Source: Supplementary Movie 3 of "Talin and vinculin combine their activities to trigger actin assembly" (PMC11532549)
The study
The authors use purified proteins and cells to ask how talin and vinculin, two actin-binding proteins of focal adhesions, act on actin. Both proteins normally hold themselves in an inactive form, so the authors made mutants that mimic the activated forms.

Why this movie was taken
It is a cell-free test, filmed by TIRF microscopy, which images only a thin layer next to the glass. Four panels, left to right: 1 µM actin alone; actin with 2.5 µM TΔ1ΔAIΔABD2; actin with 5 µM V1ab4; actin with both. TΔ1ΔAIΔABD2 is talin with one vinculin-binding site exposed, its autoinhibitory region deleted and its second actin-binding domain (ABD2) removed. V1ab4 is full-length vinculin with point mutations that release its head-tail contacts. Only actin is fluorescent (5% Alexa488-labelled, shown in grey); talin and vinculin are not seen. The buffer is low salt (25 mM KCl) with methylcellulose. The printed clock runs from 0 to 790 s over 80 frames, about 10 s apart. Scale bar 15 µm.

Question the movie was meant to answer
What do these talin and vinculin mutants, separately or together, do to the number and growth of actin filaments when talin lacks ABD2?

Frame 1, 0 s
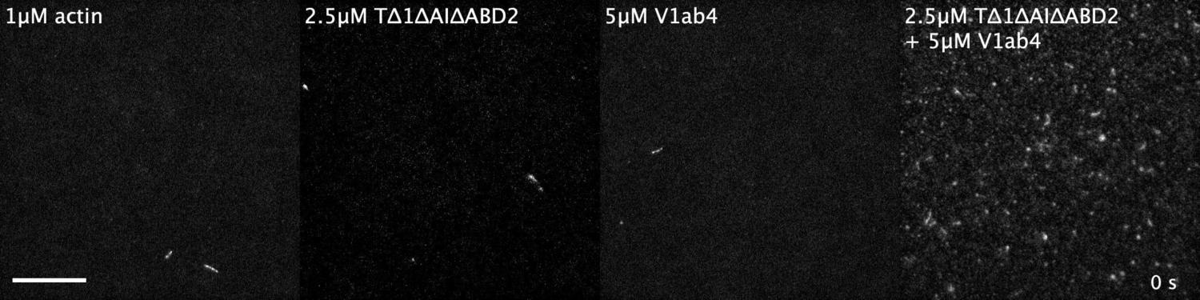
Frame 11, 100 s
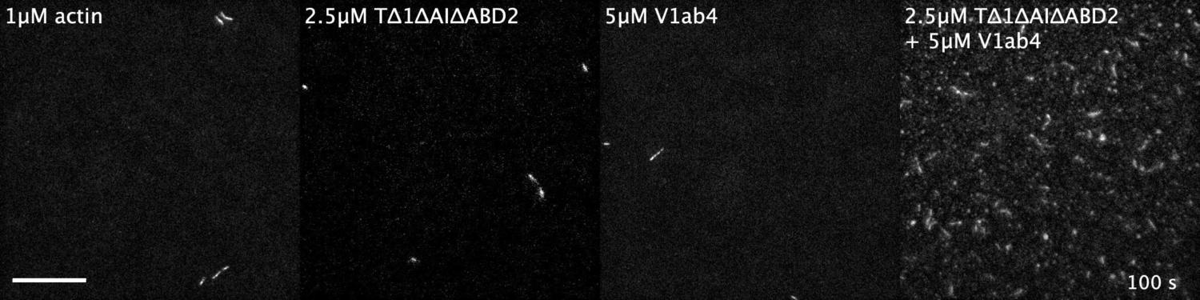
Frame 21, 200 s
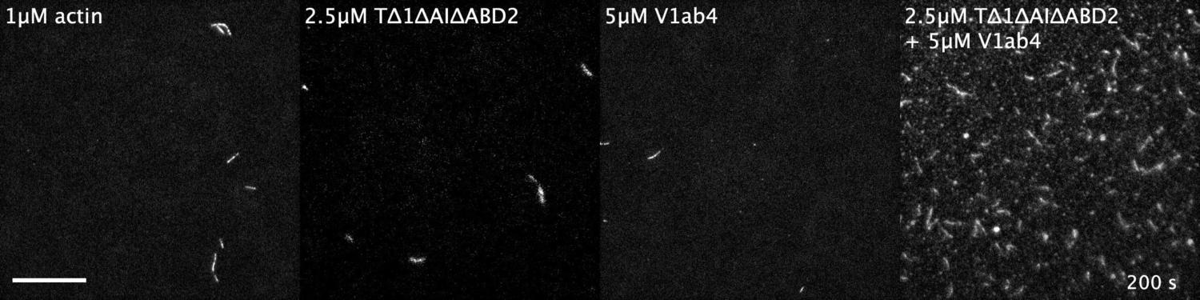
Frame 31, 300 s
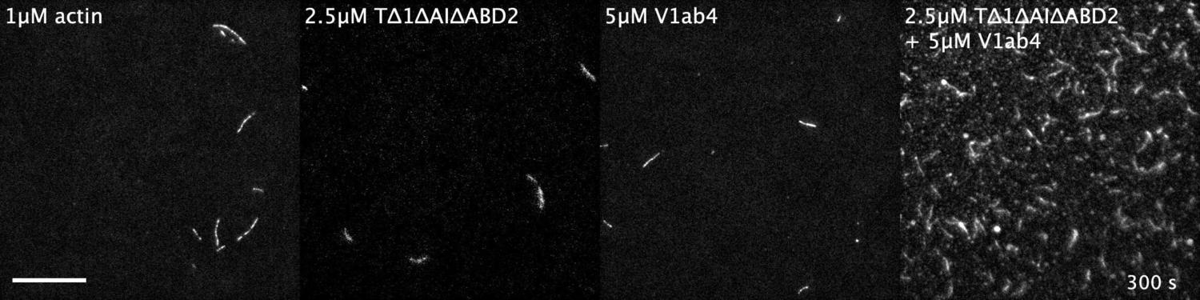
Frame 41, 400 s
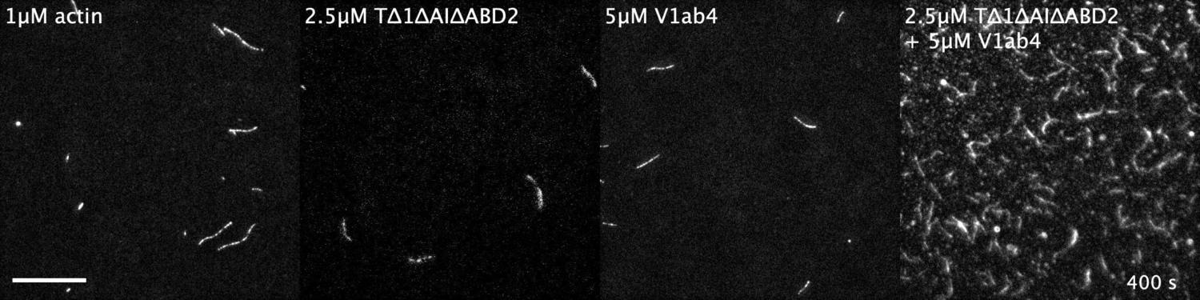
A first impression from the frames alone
Most filament ends made by the talin-vinculin pair may be barely growing: many nuclei, few fast ends. The combined field starts with scores of puncta and short rods, yet traceable actin rose by only about 90 µm from 200 to 300 s and 50-70 µm in each late interval. If every one of scores of filaments had one end growing at the actin-alone rate in the notes (2-2.5 µm per 100 s), the gain would be well above this even without landing, and some of the gain is landing. The pair may therefore nucleate filaments and leave most barbed ends slowed or intermittently capped, so that a few active ends do most of the growing. Monomer depletion in solution, or only a fraction of puncta being filaments, could give the same shortfall.

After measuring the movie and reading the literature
Slowed filament ends: already the paper's own finding
The talin-vinculin pair makes many actin filaments, and the 54 long ends that could be followed grow slowly with stops at broadly similar speeds, as the paper reports, with no sign among them of a few fast ends doing most of the work.

Talin and vinculin, both unlocked by mutation, turn an almost empty field of actin into a crowded one. The first reader summed visible actin, found the gain too small for so many filaments, and proposed that most new ends hardly grow while a few fast ones do the work. The first half is close to the paper's central result. The second half is not seen in the ends that can be followed, and is untested in the shortest filaments. What causes the stalls cannot be tested here either, because talin and vinculin are unlabelled.

The sum is a weak argument. Length gained from 200 to 300 s is 89 to 187 µm depending only on threshold, and crowding hides more later. The comparison rate was also high: the paper's 25 mM KCl actin rate converts to about 1.46 µm per 100 s.

Single ends tell more. Filaments in the combined field stay in place, so kymographs are clean. All 18 clear fronts averaged 0.51 to 1.03 µm per 100 s, mean 0.75. Of 54 automatically found long fronts, the fastest quarter supplied 37% of summed growth. They stall: 30% of front time lies in dwells of at least 100 s, which simulated steady growth never gives. Speeds fall only about 10% during filming, which argues against monomer running out. Stalling repeats in the combined panels of Movies 1 and 2.

Several measurements cut the other way. Between 22 and 31% of isolated short rods showed no extension in 400 s, and 54 long fronts are a minority of the roughly 280 filaments implied by Fig. 3H. Vinculin alone gave rates of 0.74 to 1.37, overlapping the pair, and the detector also reports pauses in swivelling control panels.

The paper says the main point for this very condition: frequent pauses from barbed-end capping, half-life 99.6 s from 1619 pauses, in Fig. 3E, beside filament counts in Fig. 3H. Reviewers raised a leaky capper and sticking.

One loose end remains. Fig. 3F omits between-pause growth for this talin. Here even the best 100 s of each end has median 1.03 µm, where the published off-rate with free growth between predicts 1.44 to 1.64 in simulation. Shorter caps, slower growth, surface friction or unmeasured free actin could explain it, and Movie 2 also fits best with shorter caps, so I give this about 15%.

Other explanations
(1) A few active ends do most of the growing (the reader's special claim): about 15% for the whole field. Against: among 54 long fronts the fastest quarter supply 37% and 18 clean fronts cluster. For: 22-31% of short rods do not extend in 400 s, and selecting fronts of >=2.5 µm out of roughly 280 filaments leaves most ends untimed. Not seen in the traceable ends; untested in the rest. (2) Monomer depletion during the movie: about 10% as main cause. End rates fall only about 10% and the paper's filament count rises almost linearly. Depletion before frame 1 cannot be excluded. (3) Sticking to glass causes stalls: about 20% as a contributor. Combined-field filaments stay in place while controls swivel. A reviewer asked this; the authors cite earlier work on immobilised filaments and agreement with bulk assays. (4) The reader's total-length shortfall depends on threshold and crowding: well supported, but does not explain slow single-end rates. (5) Landing of formed filaments: real for some (vertical fronts in kymographs 6, 22, 36); very fast fronts were excluded from rates.

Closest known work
Nearest: PMC11532549 (the source paper, opened): same proteins, same movie, same conclusion of nucleation with transient barbed-end capping. Left as new: only the net rates of single ends and the between-pause question for ABD2-less talin, both from one field. PMC3635976 (opened): simulations of open vinculin or its tail capping the barbed end, citing earlier bulk work on tail nucleation and capping; no talin, no single-filament rates. PMC12674126 (opened): villin nucleates and caps the barbed end of an actin trimer; another protein. PMC7500696 (leiomodin, leaky pointed-end cap) and PMC7509490 (Flightless-I): abstracts only.

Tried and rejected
'Few fast ends': not seen among 54 traceable ends, but not excluded for short filaments. Progressive depletion as main cause: end rates fall only about 10%. Drift: none. First rod-fate test had sideways controls of 40-64% at +400 s and was discarded, then rerun on isolated rods with matched controls. Kymographs of single-protein panels are unreliable because filaments swivel; lengths were tracked frame by frame instead, still noisy from merging. Front 20's short-interval speeds in a check are an ordering error and not used; its overall rate is within the group. A first simulation grid crashed and was rerun. Not run: timing of short-filament ends, a matched pause count in an unpaused control, free-monomer measurement (impossible from this file).

